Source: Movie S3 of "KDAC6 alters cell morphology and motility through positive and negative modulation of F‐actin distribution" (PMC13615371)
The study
The authors use human HT1080 fibrosarcoma cells edited at the endogenous KDAC6 gene to inactivate one of its two catalytic domains (CD1 or CD2), or to knock the gene out, and compare cell shape, movement and F-actin with wild-type cells by live and fixed imaging.

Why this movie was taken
It is the example for the 6CD1m line (KDAC6 H216A, CD1 inactive); companion movies show wild-type, knockout and CD2-inactive cells. Left panel: phase contrast. Right panel: green fluorescence, shown in grey, from Lifeact-EGFP, which binds F-actin. The plasmid was transiently transfected, so untransfected cells are also present in the wells. Cells sit in a 96-well plate and were imaged on an Incucyte at 20X, one frame every 5 min; 61 frames, printed clock 0:00 to 5:00 (h:min). Scale bar 50 µm.

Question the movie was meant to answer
How do these cells move and change shape over time, and where is F-actin within them as they do so?

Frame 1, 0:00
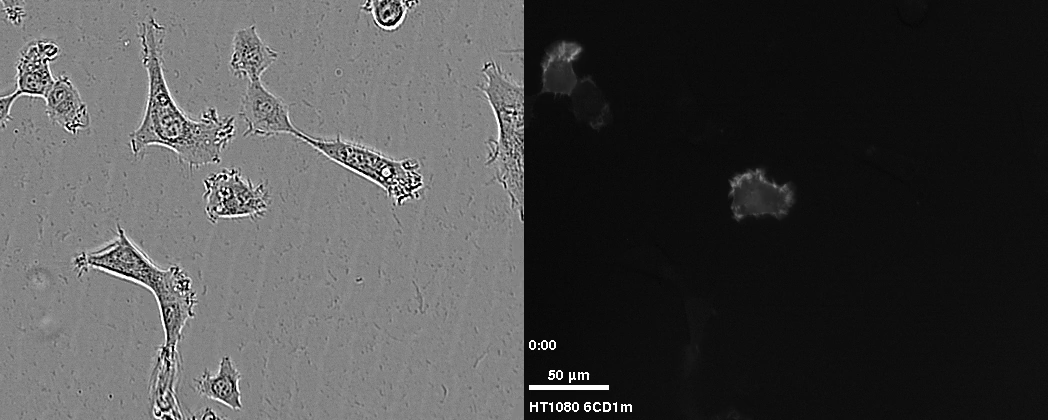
These are HT1080 fibrosarcoma cells, which crawl individually: actin polymerises beneath the leading membrane to push out lamellipodia and ruffles, adhesions grip the substrate, and myosin contraction pulls in the rear. KDAC6 is a mainly cytoplasmic deacetylase. In other work its substrates include α-tubulin, which links it to microtubule behaviour, and cortactin, which links it to branched actin. Most tubulin deacetylation is attributed to CD2, while CD1's role is less clear. Here H216A disables CD1 in the endogenous protein, so the movie can show how cells move and place F-actin without that activity.

The cells are already spread, and several are polarised, with a broad, ruffled end opposite a drawn-out tail; a single frame cannot show which way they will travel. A rounded cell at the upper edge is probably dividing or weakly attached. The compact central cell concentrates Lifeact-EGFP along a jagged rim, strongest on its upper and side margins, with a weaker diffuse interior, so F-actin is enriched in several peripheral protrusions and no single front dominates. In the upper-left pair, one cell has a bright F-actin-rich ruffle facing away from its dimmer neighbour. The elongated cell in the close-up region ruffles in phase but is almost dark in fluorescence, most likely because it lacks the plasmid, not F-actin.

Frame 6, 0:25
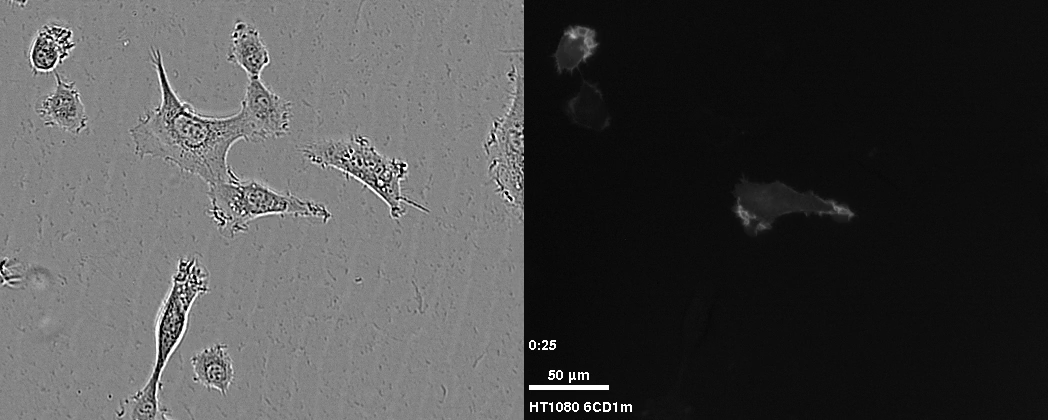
The central cell has given up its all-round protrusion and become bipolar, and it starts to do so before touching a neighbour. By 0:05 it has pushed one end out by about 20 µm, with Lifeact-EGFP at both ends, while a clear gap still separates it from the large untransfected cell. That cell spreads down onto its bright upper-left ruffle by 0:10. By 0:15 that corner is a dim, drawn-out point, and F-actin is concentrated in a lower-left ruffle and the opposite tip, where it remains. Contact inhibition may have removed the one ruffle, but spontaneous repolarisation better explains the elongation. With two F-actin-rich ends probably pulling against each other, the cell stretches more than it travels.

In the upper-left pair, the brighter cell keeps its ruffle away from its partner while the bridge between them thins to a thread. The elongated cell on the right frees its tail by 0:05, and the lower-left cell retracts its side arm between 0:05 and 0:10, then extends into a spindle with a ruffled upper end. Such rapid retraction suggests adhesion release under actomyosin tension, so protrusion and detachment both continue without CD1 activity.

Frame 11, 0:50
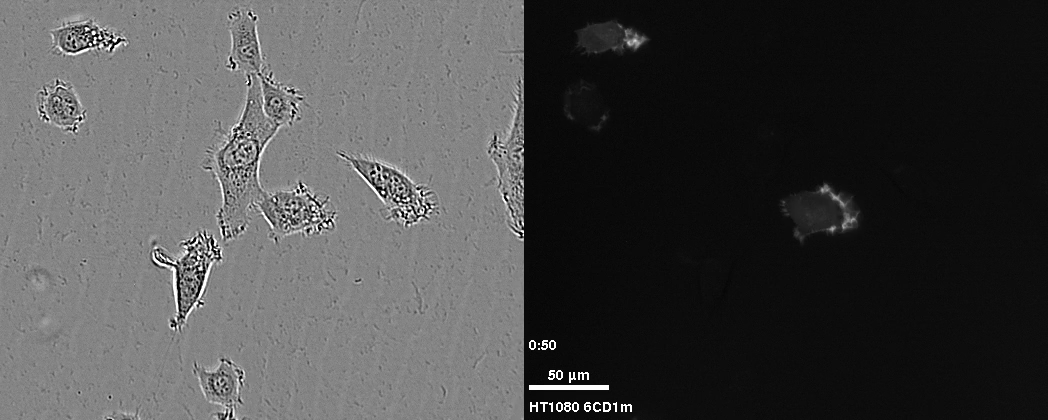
The central cell has settled its tug-of-war: the right-hand end becomes the front and the left end becomes the rear. Lifeact-EGFP in the lower-left ruffle shrinks to a small tip by 0:40, while F-actin spreads along the opposite end into a broad, spiky margin by 0:50. The rear comes in by about 30 µm while the front barely advances, so the cell body is mostly catching up with an existing anchor, probably through actomyosin contraction as the rear adhesions release. The large neighbour pulls in its side arm and extends into the vacated space.

The right-hand untransfected cell likewise changes from ruffling at both ends to one broad front with a tapered tail. The brighter upper-left cell separates from its partner and elongates behind an F-actin-rich front. The lower spindle's tether recoils abruptly between 0:35 and 0:40, as expected for detachment under tension; the loop beside it at 0:50 is probably drifting debris. Loss of CD1 activity therefore does not prevent these cells from polarising.

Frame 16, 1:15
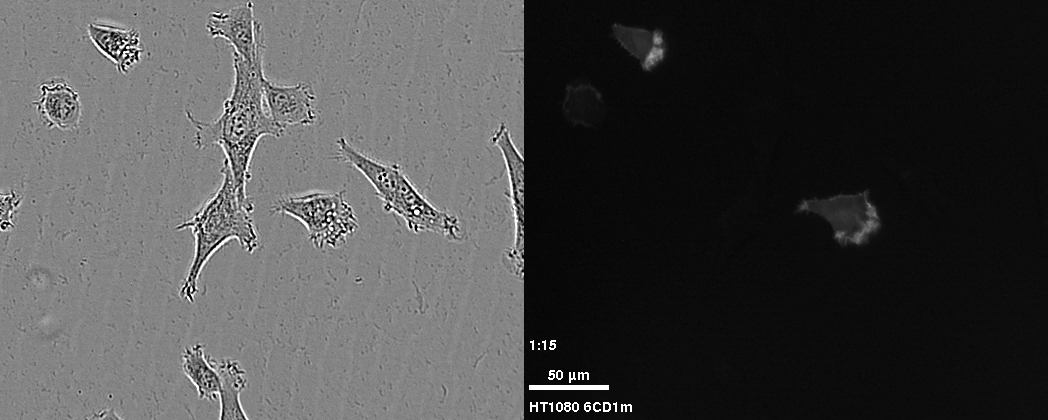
The central cell now crawls as a polarised unit: its front and rear each advance roughly 12 µm, whereas earlier only the rear came in. A competing F-actin-rich protrusion on its upper side persists to 1:00, shrinks to a point by 1:05 and is absorbed by 1:10. Lifeact-EGFP then concentrates along the broad front and spreads around its lower corner, leaving a small bright tip on the tapered tail. Actin assembly and tension from the winning front probably suppress the side protrusion.

The bright upper-left cell moves more jerkily. Its rear snaps in by 0:55 and the body rounds up while the F-actin-rich front holds; it then respreads into a wedge with a wider front. The lower spindle also rounds by 0:55, with fine strands still marking the path of its lost tether, as expected of retraction fibres. It then respreads against the large neighbour and grows a long process away from it. The dim former partner stays compact and barely travels, so motility varies within this line.

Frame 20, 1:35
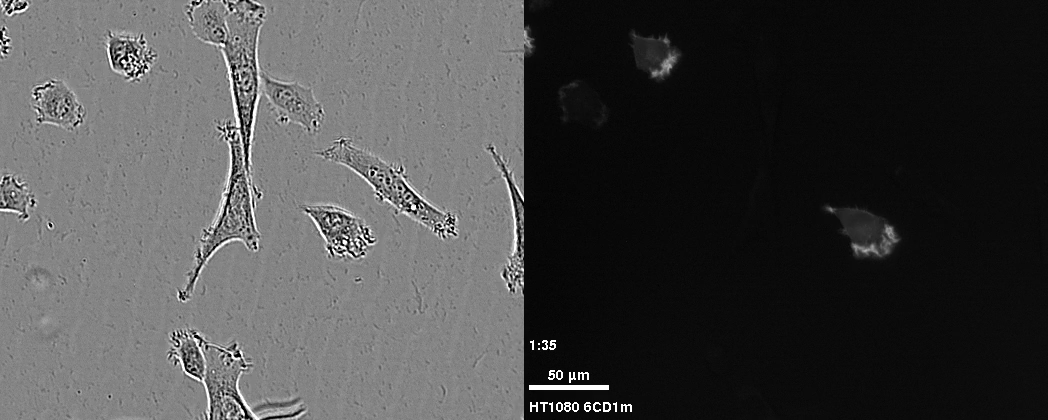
The central cell keeps its direction, but its front and rear move on different schedules. Lifeact-EGFP stays concentrated in the leading ruffles, which advance fairly steadily toward the lower right. The rear briefly re-extends by 1:20, with fine F-actin spikes and a second tip, then holds to 1:25 and comes in by roughly 15 µm by 1:30. Steady actin assembly at the front probably builds tension until rear adhesions release. An F-actin patch on the upper side at 1:25 fades by 1:35, so side protrusions still start but do not capture the front.

The bright upper-left cell rounds again by 1:20, and after partial respreading again at 1:30, with little net travel; its F-actin front survives, suggesting weak or short-lived adhesion. The right-hand untransfected cell returns to two-ended protrusion as its former tail ruffles and lengthens. The large neighbour withdraws its side arm and narrows, while the lower spindle extends a ruffled end up along it, so contact does not always stop protrusion.

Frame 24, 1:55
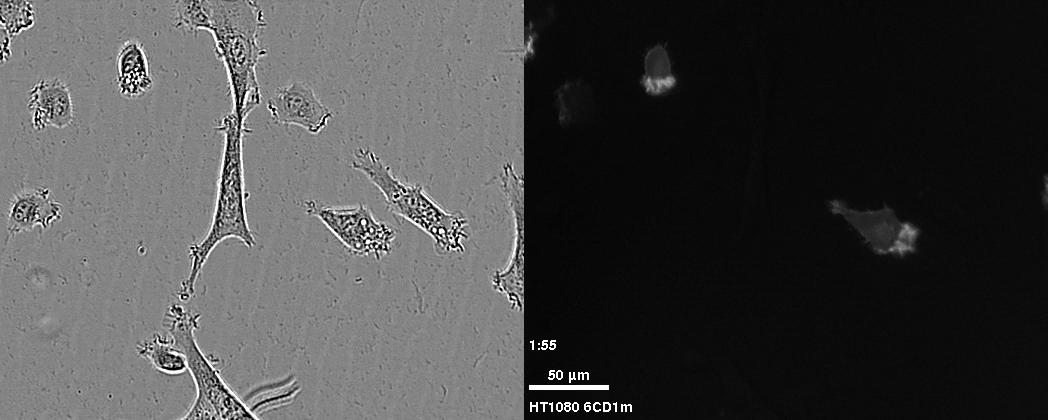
The central cell still crawls toward the lower right, but its rear is a dynamic second protrusion, not a passive tail. Lifeact-EGFP forms a ruffle at the rear tip as it re-extends about 9 µm by 1:45. The tip then snaps in by roughly 20 µm by 1:50 and re-extends with a new F-actin tuft by 1:55. The front meanwhile gains about 12 µm, and F-actin fades from the lower margin and concentrates in the leading ruffle. Actomyosin tension probably releases rear adhesions, but does not stop actin assembly restarting there.

The upper-left cell turns without losing polarity: its F-actin-rich ruffle shifts around the margin into a compact cap at its lower end by 1:50. The bullet-shaped body follows by several micrometres, so here a rounded shape accompanies productive migration.

The right-hand untransfected cell pulls in its rear by 1:40, which ruffles again by 1:55. The large neighbour retracts its long lower process, and its smaller contact loses the tether between them. The lowest cell drops one arm as its opposite arm extends, consistent with competing protrusions.

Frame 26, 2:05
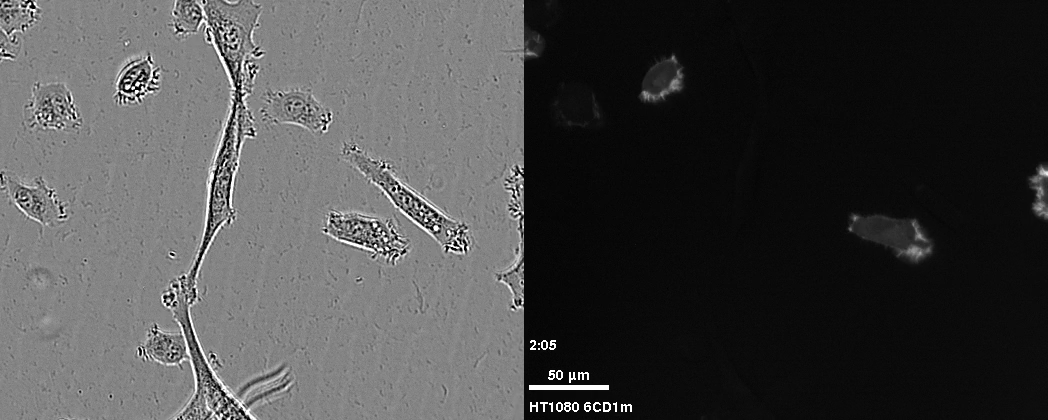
The central cell completes another stretch-and-release step toward the lower right. Its Lifeact-EGFP-tipped tail lengthens slightly by 2:00, while an F-actin patch appears on the rear shoulder; by 2:05 the tail has recoiled about 20 µm, leaving a blunt rear with two small F-actin foci. The shoulder patch is no longer distinct, so it was either lost or drawn into the new rear margin. The front gains about 9 µm and its F-actin splits into two lobes, suggesting that assembly is divided along the leading edge. Such rapid recoil again favours adhesion release under tension.

In the upper-left cell, the F-actin cap spreads from the lower end along the right side and the body turns with it, so the front reorients with little travel. Another Lifeact-positive cell advances into the field from the right with a broad, ruffled F-actin margin.

The right-hand untransfected cell extends its rear ruffle by 2:00, then partly withdraws it while its opposite end barely moves. The large neighbour narrows, and the lowest cell's ruffled end pushes up to meet the spindle's thinning process.

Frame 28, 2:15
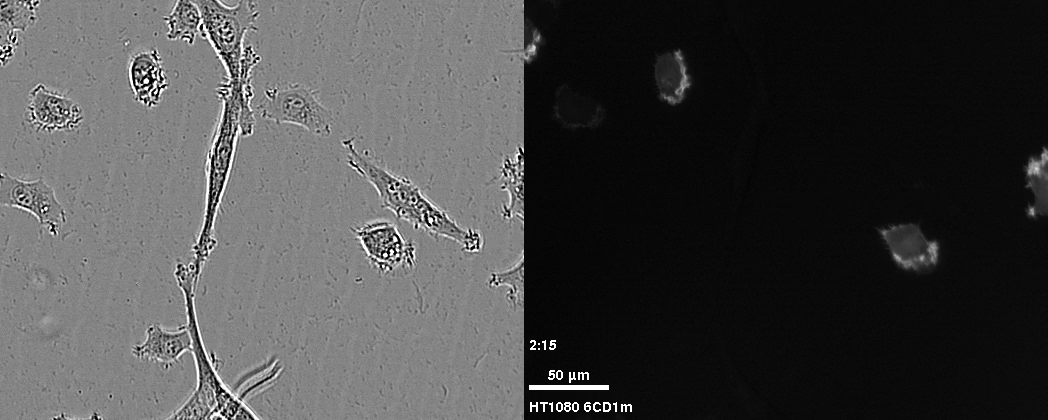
The central cell completes another rear release and now starts to turn. Its tail comes in by about 15 µm by 2:10 and then nearly stops, while the front gains only about 3 µm, so the body shortens behind an almost stationary front. Lifeact-EGFP leaves the two rear foci and the upper part of the front, where a small patch at 2:10 is gone by 2:15. F-actin instead lines the lower margin, which moves out by about 6 µm. Actin assembly has probably shifted sideways along the old front, although fine spikes persist at the rear corner.

The upper-left cell's F-actin crescent stays on its right side and the body follows by about 6 µm, so its reorientation now yields travel. The Lifeact-positive cell at the right edge splits its front into two F-actin-rich lobes around a dimmer margin.

The lower spindle's process becomes thinner where it overlaps the lowest cell's arm, and its ruffle moves back up the shaft, but a fine strand still lies along that arm. The contact thus appears to hold while ruffling shifts away from it, rather than triggering full withdrawal.

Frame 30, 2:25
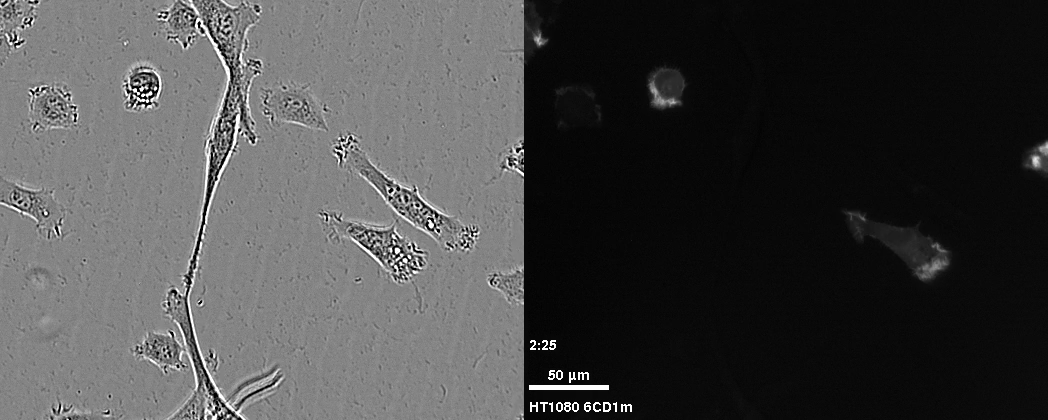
The central cell goes back to stretching between two protrusive ends, so the turn suggested at 2:15 does not develop. Its front moves first, gaining about 10 µm by 2:20, then almost stops while the rear extends by nearly 20 µm. Lifeact-EGFP leaves the lower margin, which becomes smooth and concave, and concentrates in the broad front ruffle and a weaker, flared rear with fine spikes. Actin assembly is thus confined to the ends, with tension probably drawing in the sides.

The upper-left cell's F-actin shifts from its right side to its lower end by 2:20, leaving a pointed rear that retracts as the body rounds and moves about 5 µm. At the right edge, the Lifeact-positive cell loses its lower F-actin lobe and retracts that side, keeping its upper lobe.

The right-hand untransfected cell's lower end retracts, then re-extends, ruffled. The lower spindle's body draws away by roughly 10 µm while its process, still overlapping the lowest cell's ruffled end, is stretched thin, so that contact goes on holding under probable tension.

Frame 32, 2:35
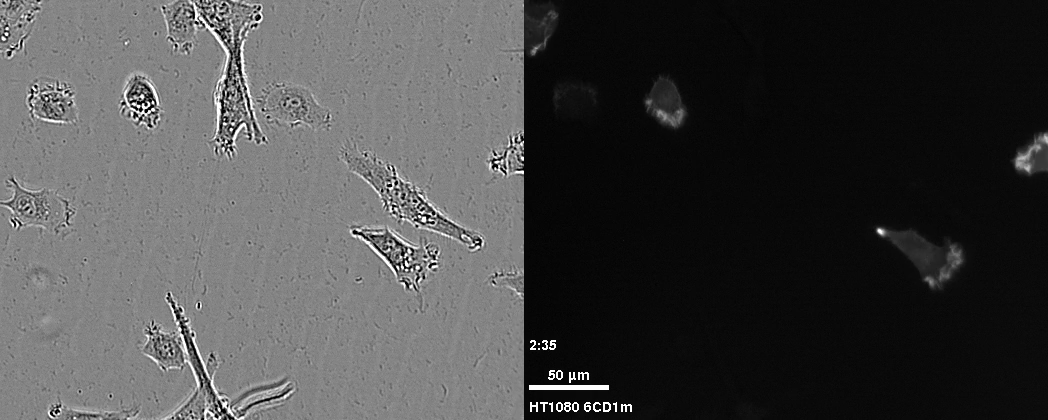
The central cell makes its largest tail release so far. The rear first lengthens by about 10 µm by 2:30 while the front nearly stalls and its Lifeact-EGFP draws into a compact band. The tail then recoils about 32 µm by 2:35 as the front gains roughly 7 µm and its F-actin loosens into broader ruffles. Releasing rear tension may help the front advance. The retracted tip carries an intense, compact Lifeact spot, probably collapsed tail cortex and actin, though local thickening could also brighten it.

The lower spindle loses its long process by 2:30, a roughly 90 µm retraction within one interval that leaves faint strands. Its body then respreads with a forked, ruffled lower end, while the lowest cell's ruffled tip narrows. Losing their overlap may have triggered that, but the order does not prove it.

The upper-left cell spreads upward by 2:30, then retracts that end; its F-actin-rich lower front advances about 12 µm overall. The right-hand untransfected cell's lower end tapers.

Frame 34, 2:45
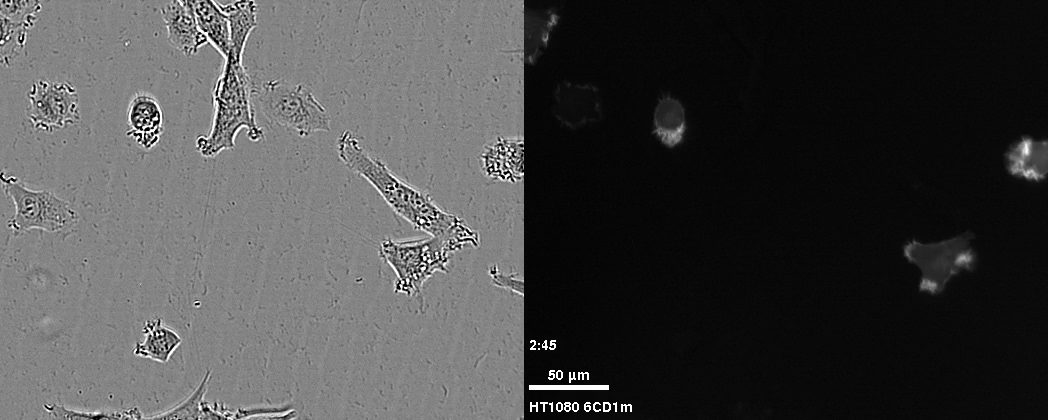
The central cell changes from a tail-and-front shape to a tripod, and its forward movement slows. Its rear comes in by a further 19 µm or so by 2:40, then stops. The intense Lifeact-EGFP spot fades during this recoil and is replaced by a flared, spiky F-actin rim by 2:45, so the collapsed tail was probably disassembled or spread out before protrusion restarted there. The front gains only about 6 µm overall, and its F-actin splits into two compact lobes. The upper front corner, bright at 2:40, is a dim extension by 2:45 where it meets the right-hand untransfected cell. Contact may be suppressing actin assembly locally, although that neighbour's end retracts and then re-extends, ruffled, into the same contact.

The upper-left cell stays rounded yet travels about 12 µm behind its lower F-actin cap. The right-edge cell regains its lower F-actin lobe. The lowest cell's ruffled arm recoils about 40 µm by 2:40, freeing the compact cell beside it, while the lower spindle's forked end broadens into two ruffled feet.

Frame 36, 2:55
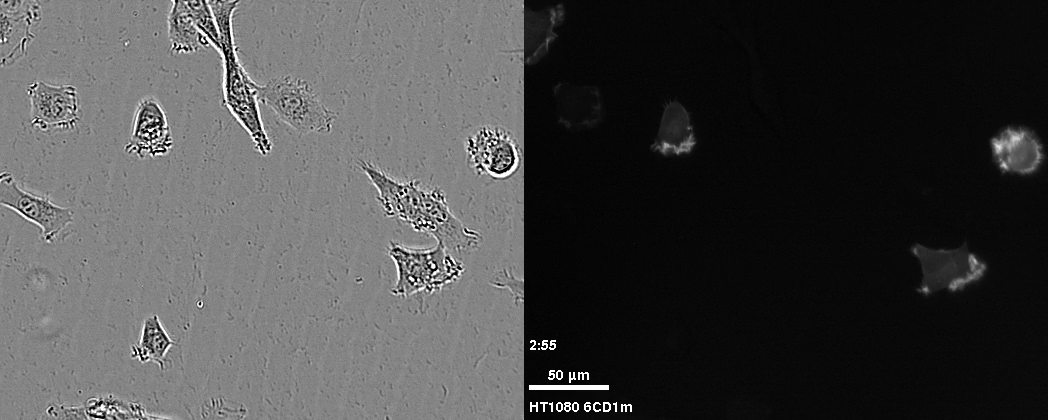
The central cell resolves its tripod into a single front, again toward the lower right. The lower Lifeact-EGFP lobe still protrudes at 2:50, while F-actin lengthens along the right margin; by 2:55 that lobe has dwindled to a small tip and one ruffled F-actin band wraps the lower-right edge. Actin assembly has probably been concentrated there at the expense of the side lobe. The rear tip extends about 6 µm, then retracts about 10 µm, while the front gains roughly 7 µm. The upper corner shrinks to a thin spike near its neighbour, which fits local suppression by contact but does not prove it.

The right-edge cell comes fully into view, rounded. Its F-actin is densest on the leading side, with short spikes around the rest, so roundness again coexists with polarity. The upper-left cell's compact F-actin cap widens into a broad front, advancing about 7 µm.

After 2:50, the right-hand untransfected cell's far end retracts over 20 µm and the spindle loses one ruffled foot.

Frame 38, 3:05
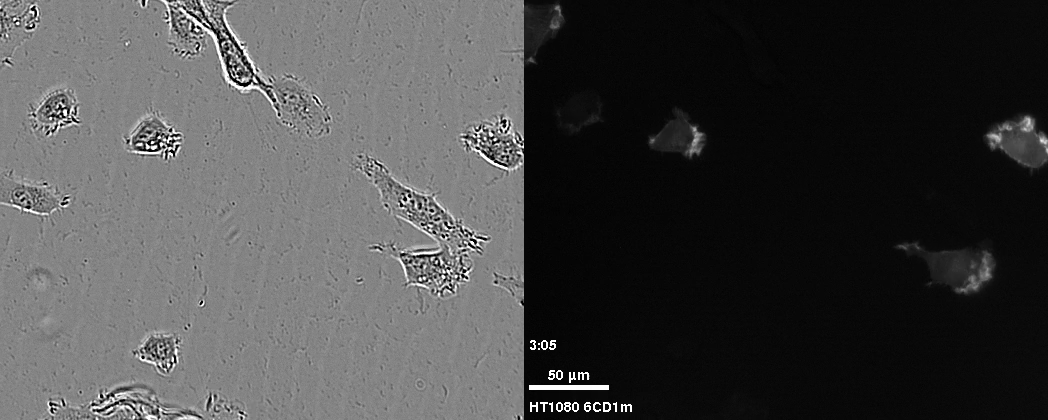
The central cell keeps its single front but again restarts protrusion at the rear. Until 3:00 the rear drifts in by about 4 µm and the lower-left F-actin tip fades, while Lifeact-EGFP gathers in a compact, folded mass at the front. By 3:05 that mass has spread into a band around the leading margin, and the upper-left corner has sent out a thin, F-actin-rich process, about 15 µm past its 3:00 position. That extension is too far to be a strand left by retraction, so actin assembly probably restarted there. The front gains only about 6 µm, so the cell mostly stretches.

The upper-left cell's rear snaps in by 3:00, rounding the body over its lower F-actin crescent; the crescent then shifts right, turning the front again. The right-edge cell flattens, and its F-actin resolves into discrete upper and leading ruffles above a thin lower rim.

The spindle's lower end recoils about 40 µm after 3:00, leaving a thin process against its flatter neighbour. The right-hand untransfected cell extends a ruffled end along the central cell, weakening the case for contact suppression.

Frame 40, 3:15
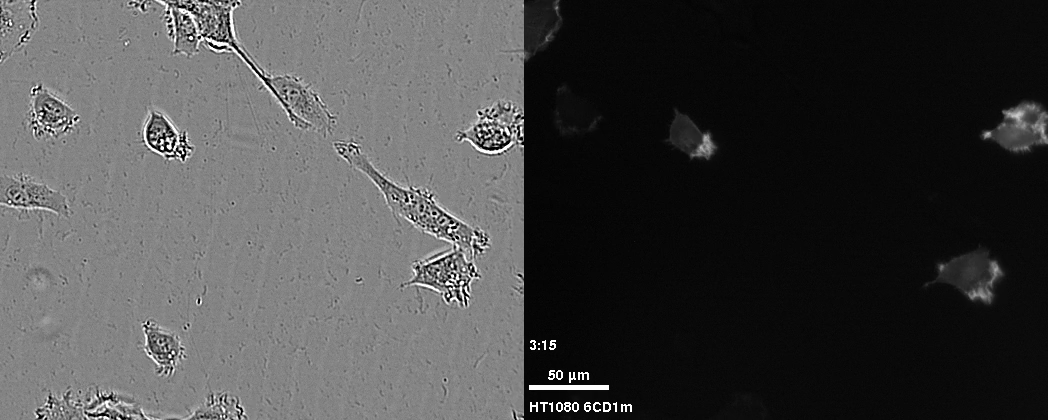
The central cell abandons the rear process it had just restarted. Its Lifeact-EGFP-tipped end narrows by 3:10 without lengthening, then recoils about 28 µm by 3:15, leaving an F-actin focus at the rear corner and a thin lower spike. Restarted actin assembly there evidently did not secure lasting attachment; tension probably broke it free. The front keeps advancing, about 6 µm in all, but its F-actin band splits into lower and side lobes.

The upper-left cell shows the same sequence in miniature: a thin upper process extends about 12 µm by 3:10 and is withdrawn by 3:15, while F-actin consolidates at the lower-right front. The right-edge cell's separate ruffles merge into a broad F-actin-rich upper margin that spreads upward.

The right-hand untransfected cell extends its far end about 16 µm without losing contact with the central cell. The spindle's body withdraws over 20 µm, but its process stays drawn out along the flatter neighbour, suggesting firmer anchorage than at the retracting tails.

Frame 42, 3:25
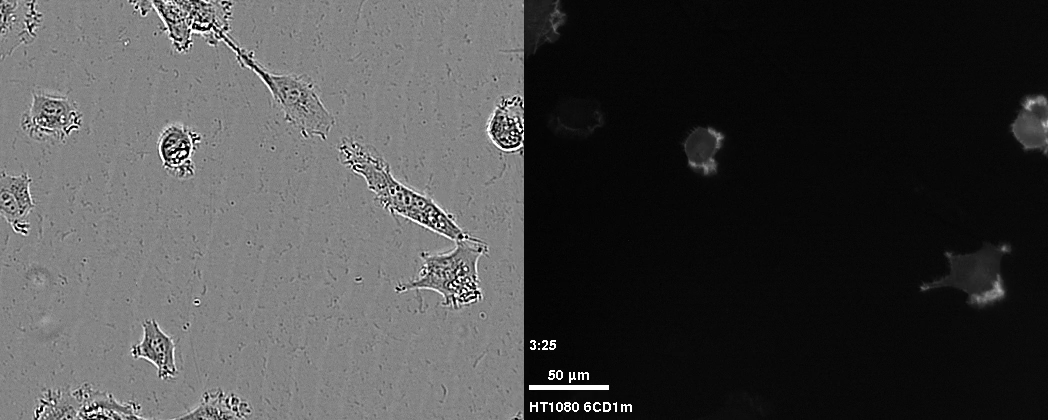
The central cell redistributes protrusion among its corners, so it changes shape more than it travels. Lifeact-EGFP in the side lobe breaks into separate foci by 3:20; by 3:25 that margin is smooth, concave and dim between a tiny upper-corner focus and one intense lower-front ruffle. The rear spike lengthens about 4 µm by 3:20, then holds. Actin assembly is probably confined to the corners, with contractile tension drawing in the sides.

The right-hand untransfected cell loses its ruffled contact end after 3:20, tapering it by roughly 13 µm, as its opposite end broadens and ruffles. Since the central cell keeps its corner at this contact, one-sided contact repulsion is possible, though spontaneous repolarisation also fits.

The right-edge cell's F-actin-tipped tail recoils about 16 µm by 3:20, and the body rounds and moves back out of view. The upper-left cell rounds but still travels about 8–10 µm as its F-actin front splits in two. The spindle's process shortens along its flatter neighbour's side and leaves it by 3:25, but a narrow bridge still joins the two cells at the neighbour's upper end, so part of that anchorage persists.

